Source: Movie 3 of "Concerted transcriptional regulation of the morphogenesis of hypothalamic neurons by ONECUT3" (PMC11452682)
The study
The authors ask what ONECUT3 does in developing neurons, using mouse tissue, C. elegans and cultured cells. In Neuro-2a cells (mouse neuroblastoma line), which do not contain ONECUT3 protein of their own, they transiently transfect a CMV-Onecut3 plasmid and compare with control-transfected cells, with or without ITX3, an inhibitor of the guanine-nucleotide exchange factor TRIO.

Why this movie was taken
It is one of four live-cell films (Movies 1-4) of these conditions. The file gives no condition label; from the text (Movie 1 is compared with Movie 3) this is most likely the Onecut3-transfected culture without ITX3, but this is inferred. Single panel, grey transmitted-light image, no fluorescent marker, so transfected and untransfected cells cannot be told apart by colour. IncuCyte SX5, 20x objective; printed clock from 0 to 4 d 20 h, about one frame per hour. No scale bar is stated.

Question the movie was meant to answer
How do the shape, processes, movement and number of Neuro-2a cells behave over several days after Onecut3 transfection?

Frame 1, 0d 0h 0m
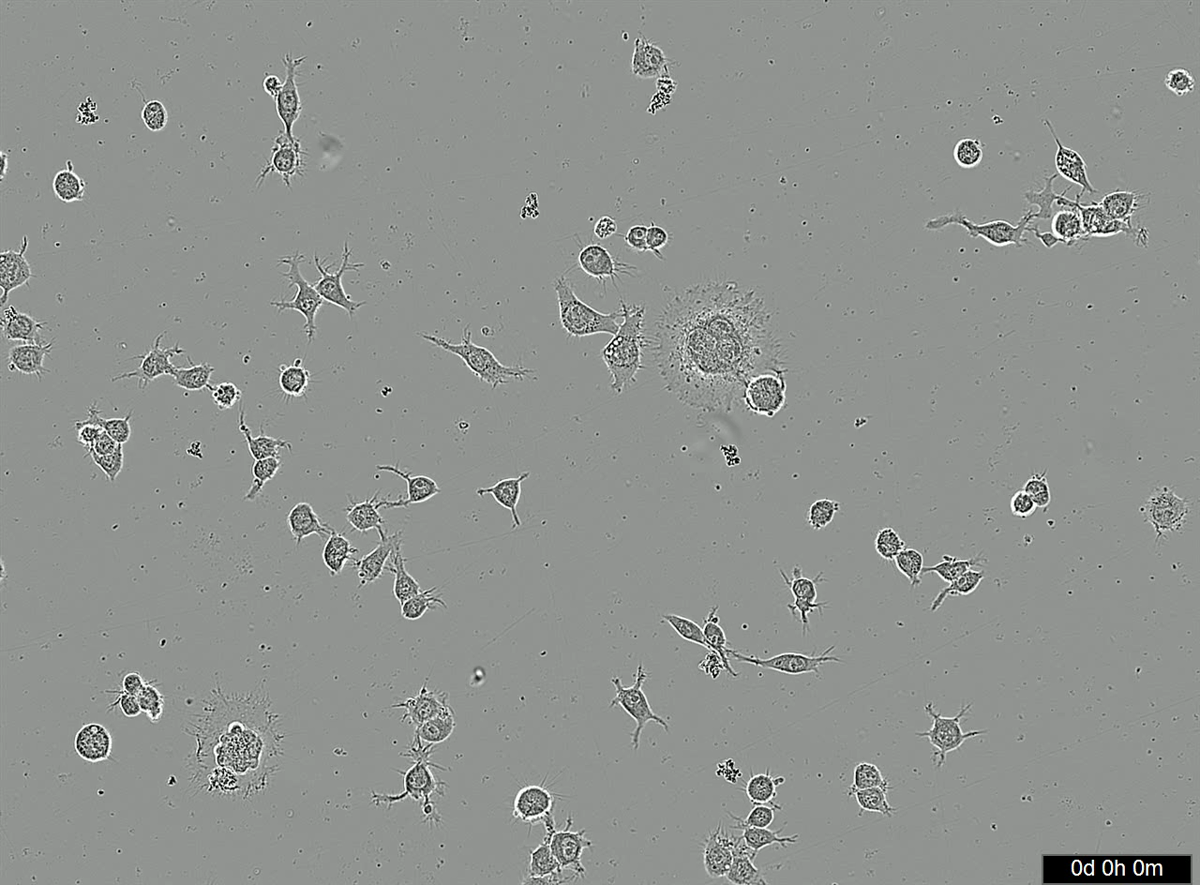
Neuro-2a cells are mouse neuroblastoma cells that keep dividing but can also grow neurites. Both behaviours depend on the same cytoskeleton: actin pushes out filopodia and lamellipodia, microtubules consolidate some of these into lasting processes, and the cell rounds up when it divides. Rho-family GTPases steer this balance; TRIO, known from other work to activate Rac1 and RhoG, is one of their switches. The cells lack their own ONECUT3, so adding it asks whether this transcription factor can shift them between proliferation and a more neuron-like form. This is probably the Onecut3-transfected culture without inhibitor, but not every cell need carry the plasmid.

At the start the population is sparse and mixed, mostly single cells and small groups or chains touching through short processes. Many cells are already attached and polarised, with spindle or multipolar bodies bearing filopodia and a few tapered extensions about one or two cell bodies long. Others are round; a single frame cannot separate mitosis from weak attachment or early death. Two giant cells have spread broad, spiky-edged skirts; one has a lobed, blebbed centre, perhaps a sign of stress or multinucleation. Scattered granular clumps are probably remains of dead cells, perhaps from transfection.

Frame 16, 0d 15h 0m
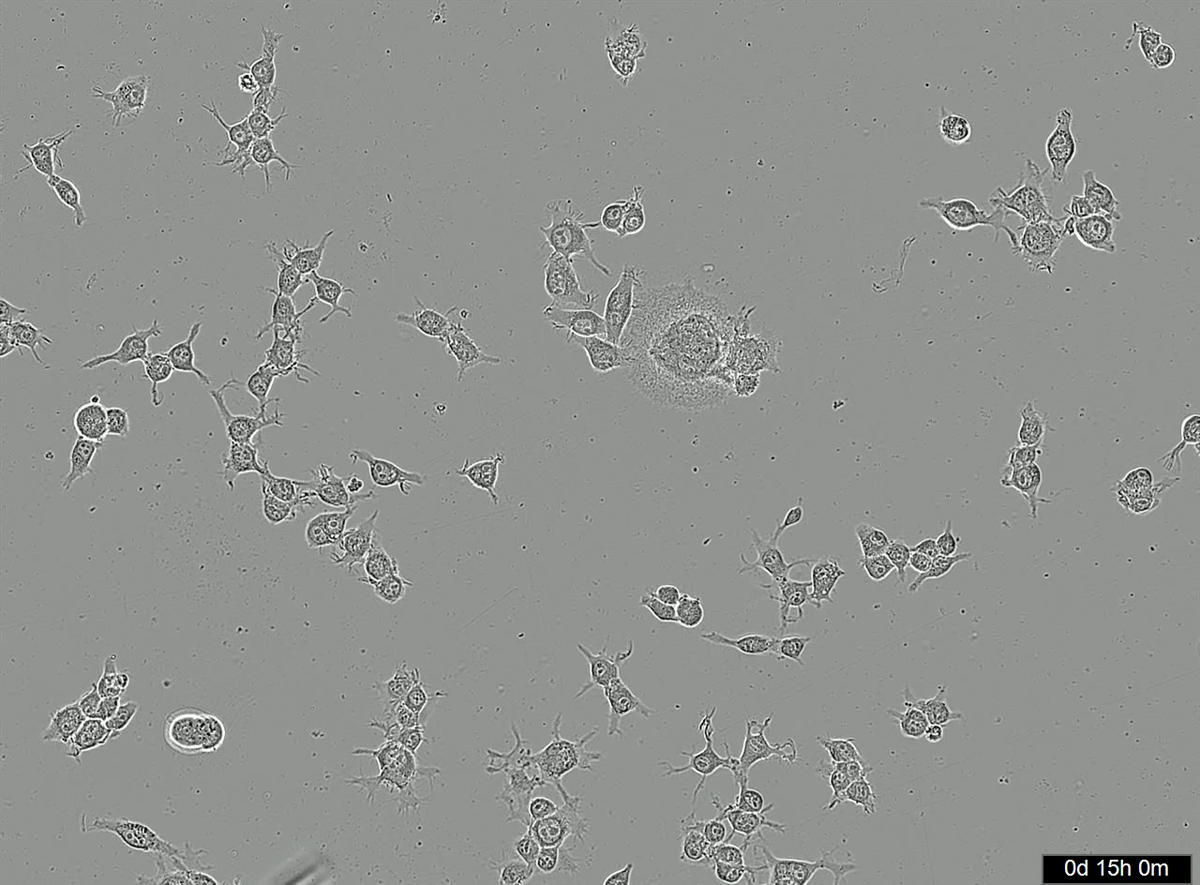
Over these 15 hours the population mainly proliferates, so neurite-bearing cells here have not left the cell cycle. Beside the central giant cell, two spread neighbours withdraw their processes and round up by 2 h, and by 5 h four flattened cells occupy their place. The isolated spindle cell nearby does the same and leaves two cells. This fits mitotic rounding, in which cortical actomyosin tightens and adhesions loosen, followed by rapid actin-driven respreading. Daughters mostly stay in contact, enlarging chains and clusters; their processes remain short.

Blebbing is not always fatal: one small tripolar cell becomes a blebbing doublet by 5 h, yet a single spread cell is there at 10 h and has regrown processes by 15 h, perhaps after failed division or loss of a sister. Likewise, the lobed giant cell I suspected was stressed regains a compact centre, then retracts its skirt into a smooth, two-lobed body by 15 h, possibly dividing. The plasmid's contribution cannot be isolated here.

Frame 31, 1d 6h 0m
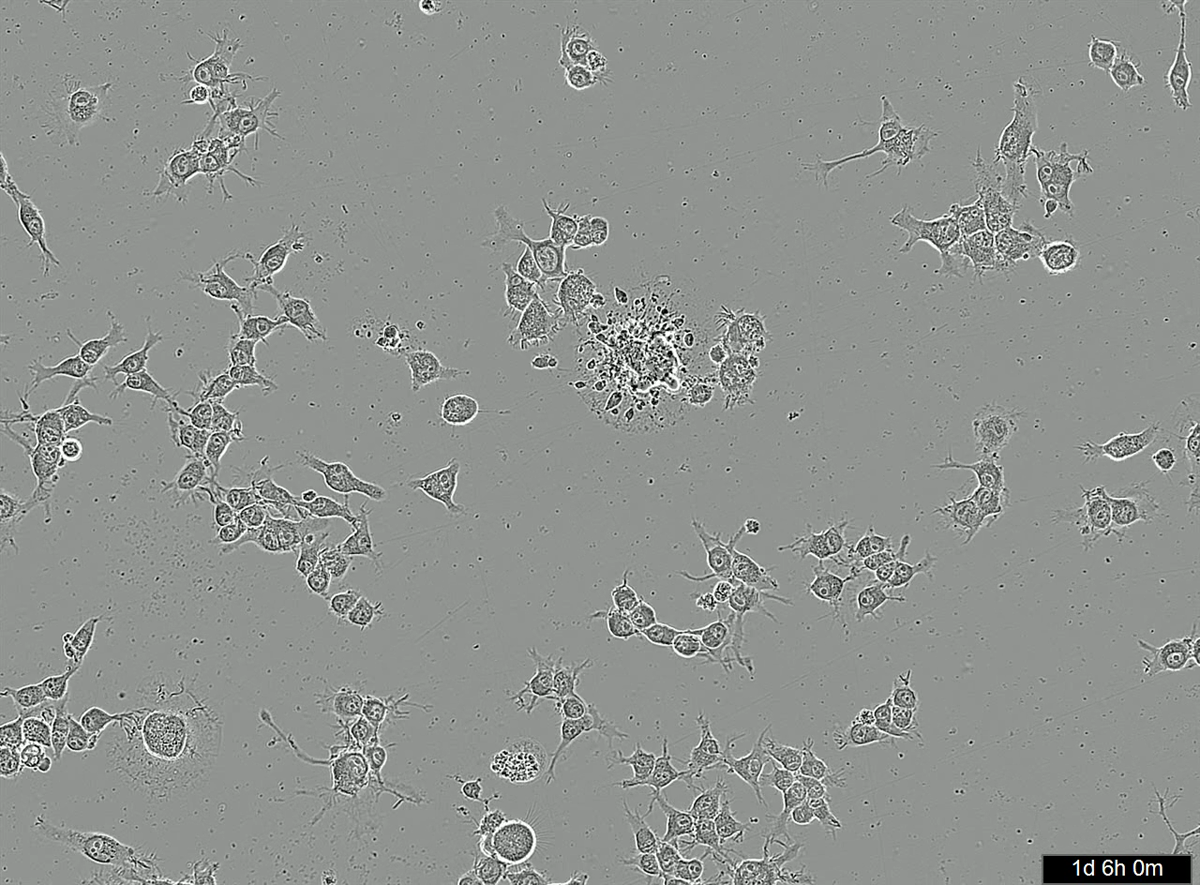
Proliferation still dominates, but large cells now show contrasting fates and a few neurites outlast division-related shape changes. The cell beside the central giant rounds up at 20–22 h, and spread cells replace it by 1 d 1 h, consistent with mitosis. The lobed giant instead pinches into three lobes at 16 h, merges again within an hour, and has flattened by 18 h as one cell, so probably a multipolar cleavage failed and left it multinucleate. Another large cell is now round with radiating fibres, anchors typical of mitotic rounding.

The central giant still looks intact at 1 d 4 h, then is dark fragments one hour later: abrupt death, mode and cause unknown. A smaller cell that was round at 21 h has been blebbed since 23 h and stays so, perhaps dying.

One large cell, in the group beside the lobed giant, has held a long, bulb-tipped process since about 22 h, suggesting microtubule stabilisation. Another extends one within the last two hours. Most processes remain short, so a link to ONECUT3 is unproven.

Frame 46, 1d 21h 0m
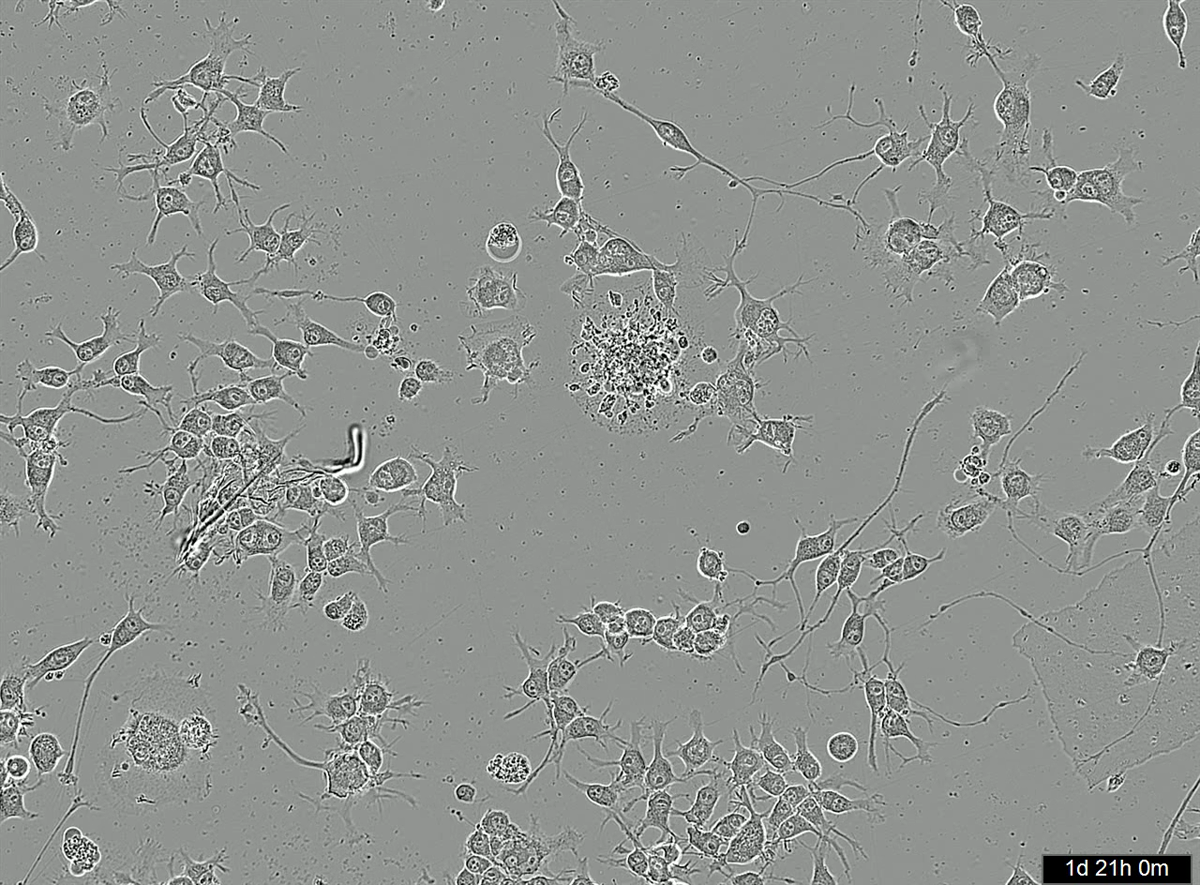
Neurite growth now becomes a major behaviour beside proliferation. From about 1 d 10 h cells send out thin, tapered, sometimes branched and beaded processes, and by 1 d 21 h several span many cell bodies; the total length of long thin processes rises about sevenfold between 1 d 6 h and 1 d 18 h while the area covered by cells grows by only a third. Microtubule-based extension is therefore probably outpacing retraction. Compact groups loosen as cells polarise along these processes. Near the top, one group grows a process by 1 d 11 h; by 1 d 16 h an elongated cell body lies along its path, suggesting soma translocation, and its distal branches reach a neighbour's neurites. Touching does not show a synapse.

The bulb-tipped process on the large cell beside the lobed giant persists, supporting its stabilisation. The large round cell has given way to a spread cluster, consistent with division, and new rounded cells show that cycling probably continues.

Many neighbours stay short-processed. Uneven ONECUT3, perhaps acting through TRIO–Rac1, could explain this; so could cell-cycle state or serum depletion. The fibres over the left cluster, present from 1 d 9 h, are probably debris, not neurites.

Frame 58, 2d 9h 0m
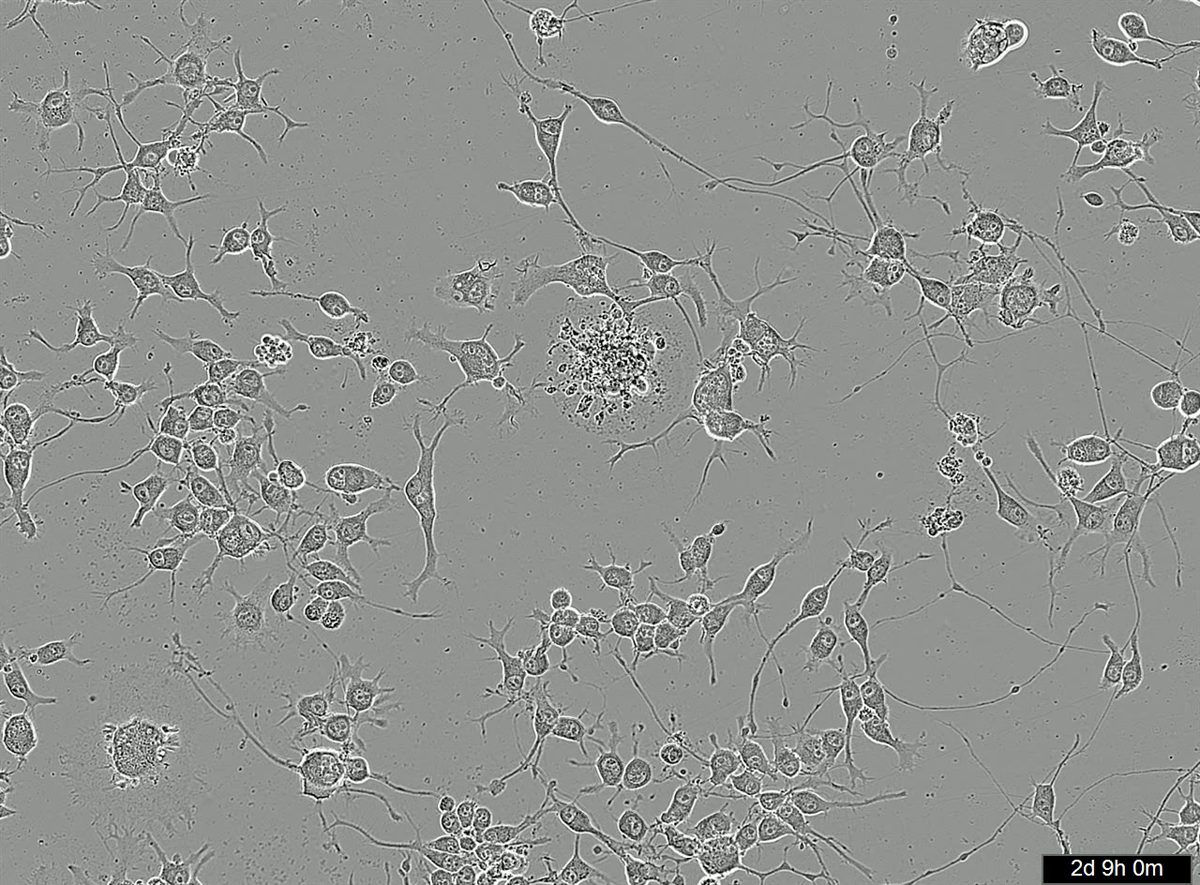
Neurites now also serve as tracks for cell-body movement, so the population is rearranging while its processes lengthen. Beside the lower-left giant, a spindle cell keeps its long leading process as its soma slides along it toward the tip after 1 d 23 h. In the lower-right group, the longest neurite is lost by 2 d 3 h as a soma appears along its former path, then joins the upper-right group. This resembles the soma translocation of migrating neurons, in which microtubules and actomyosin probably haul the nucleus forward, so losing a long process need not mean failed growth.

Other neurites persist: the bulb-tipped one is longer and frayed at its end, and thin beaded processes link groups on the right. Fresh rounding and denser lower clusters suggest continued division, while the spread cell at the top shrinks into a blebbed body by 2 d 5 h, probably dying. The left-cluster fibres vanish by 1 d 23 h, confirming debris. Without a marker or control, none of this can be assigned to ONECUT3.

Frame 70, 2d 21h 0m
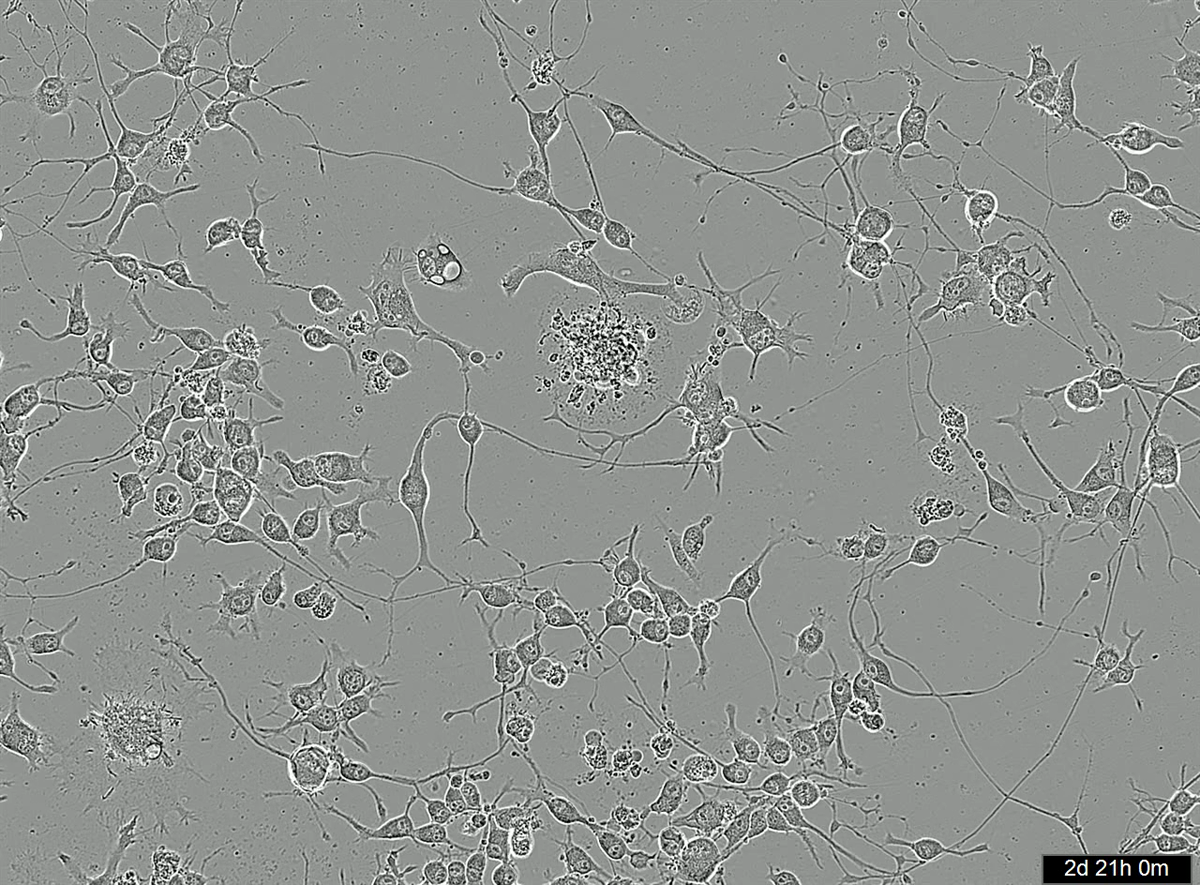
Neurites are joining separate groups into a loose network, while cell bodies still travel quickly along and between them. The spindle cell in the central gap grows a curving upper process by 2d 15h. A small cell near the lower cluster crosses the gap by 2d 17h and settles on that process by 2d 19h. By 2d 21h processes link it to the spindle cell, to the group beside the dead giant, and downward. Existing neurites probably offer adhesive guidance.

The spindle soma shifts down and then back up as its lower process retracts and regrows, so polarity is still reversible. A large cell in the left cluster stays round for several hours, then respreads as what looks like one cell: rounding here need not mean completed division.

Death accompanies growth. Cells in the lower cluster become granular fragments by 2d 15h, and a formerly spread cell shrinks and fills with large vacuoles by 2d 21h, suggesting stress or disturbed membrane trafficking. Crowding, transfection or depleted medium could contribute.

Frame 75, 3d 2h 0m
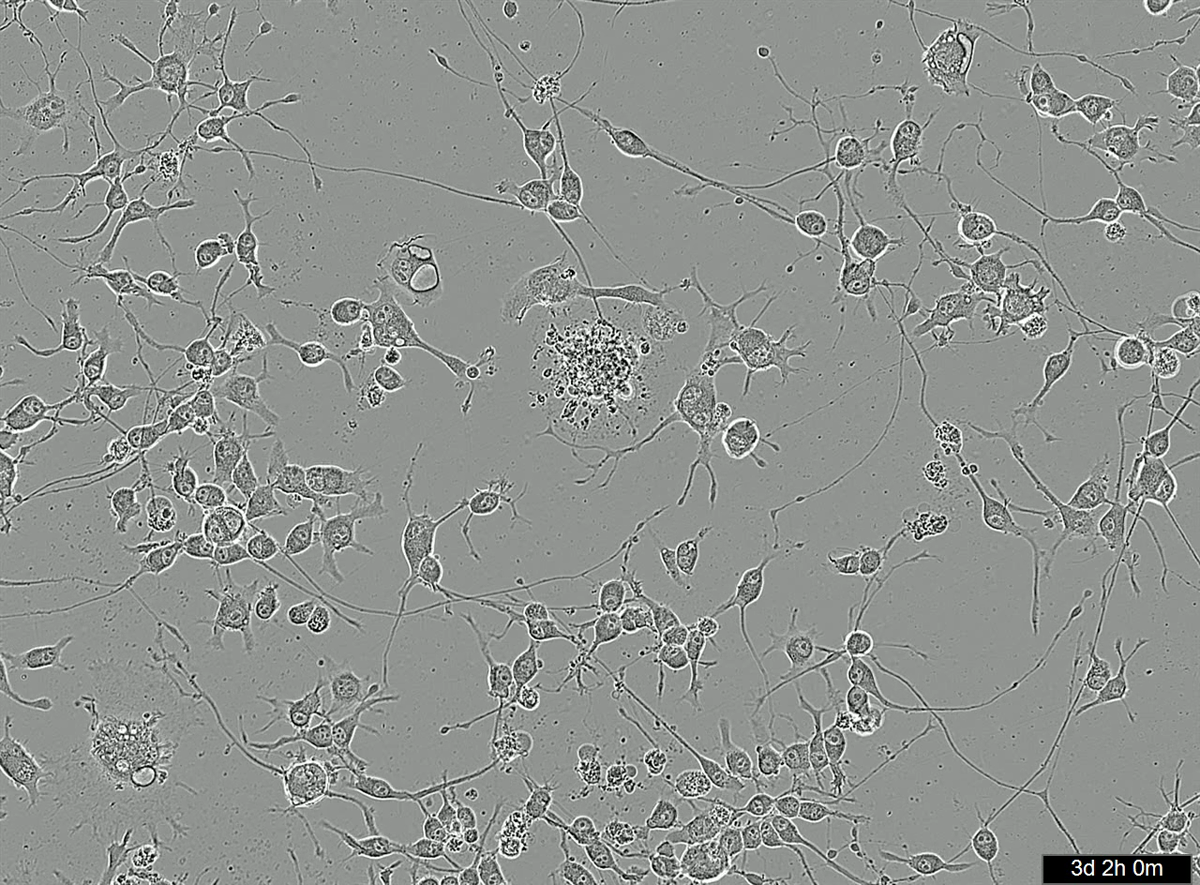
The network gains and loses connections within hours, so contact alone does not stabilise a neurite. The neurite from the upper-central group advances steadily about three cell-body lengths to reach the upper-left group, probably by continued growth-cone actin and microtubule assembly. In contrast, the small cell's link to the group beside the dead giant comes free by 2d 23h, then shortens into short, spiky processes by 3d 2h. A soma from the lower cluster meanwhile moves along a neurite to the spindle cell, again linking neurite retention to soma transport.

Cycling probably continues: a left-cluster cell is round at 3d 0h and replaced by spread cells an hour later. Its large neighbour, which earlier respread undivided, rounds again from 2d 22h without resolving, perhaps repeated failed mitosis. A newly round cell beside the dead giant is also unresolved.

The vacuolated cell survives and spreads slightly as its vacuoles appear to merge into fewer, larger ones, so its stress is not yet lethal.

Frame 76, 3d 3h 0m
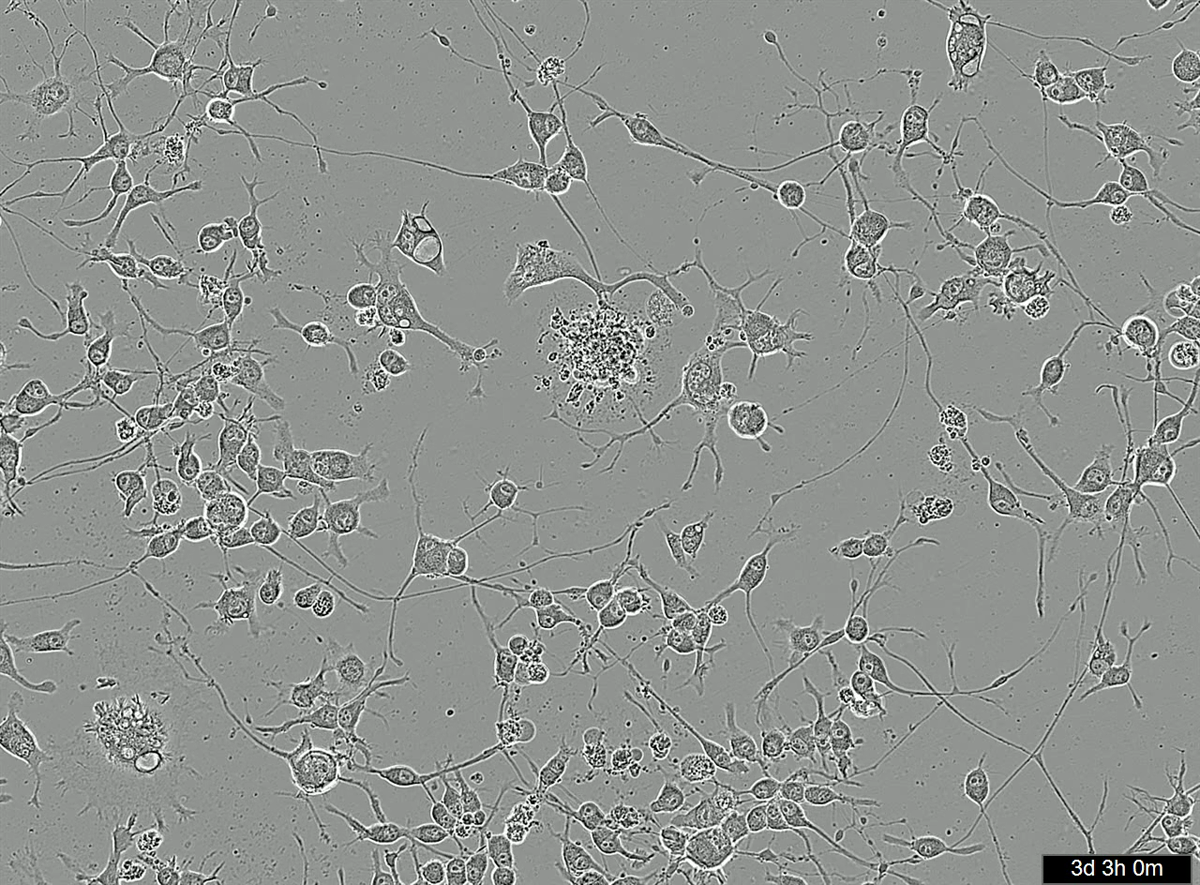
The lower-left giant is becoming heavily vacuolated while its centre contracts: a large vacuole that has sat at its edge since the previous day is now joined by several others, and within this hour the granular centre draws into a ragged, strand-edged mass. The skirt is still faintly visible and nothing has burst, so this could be disturbed membrane trafficking with contraction as readily as early death.

Elsewhere motility stays fast. The small cell that lost its link has turned its short spikes into longer, branched processes, so that retraction was reversible and its growth machinery intact. The soma beside the spindle cell slips round to its flank while the spindle's long processes hold. In the lower-right gap, a soma moves nearly two body lengths upward, trailing a process and losing its link to the neurite junction. One upper-central soma rounds as it shifts along its neurite.

The left-cluster round cell and the one beside the dead giant remain round, still undivided. The vacuolated cell spreads into an angular, spiky shape, supporting survival.

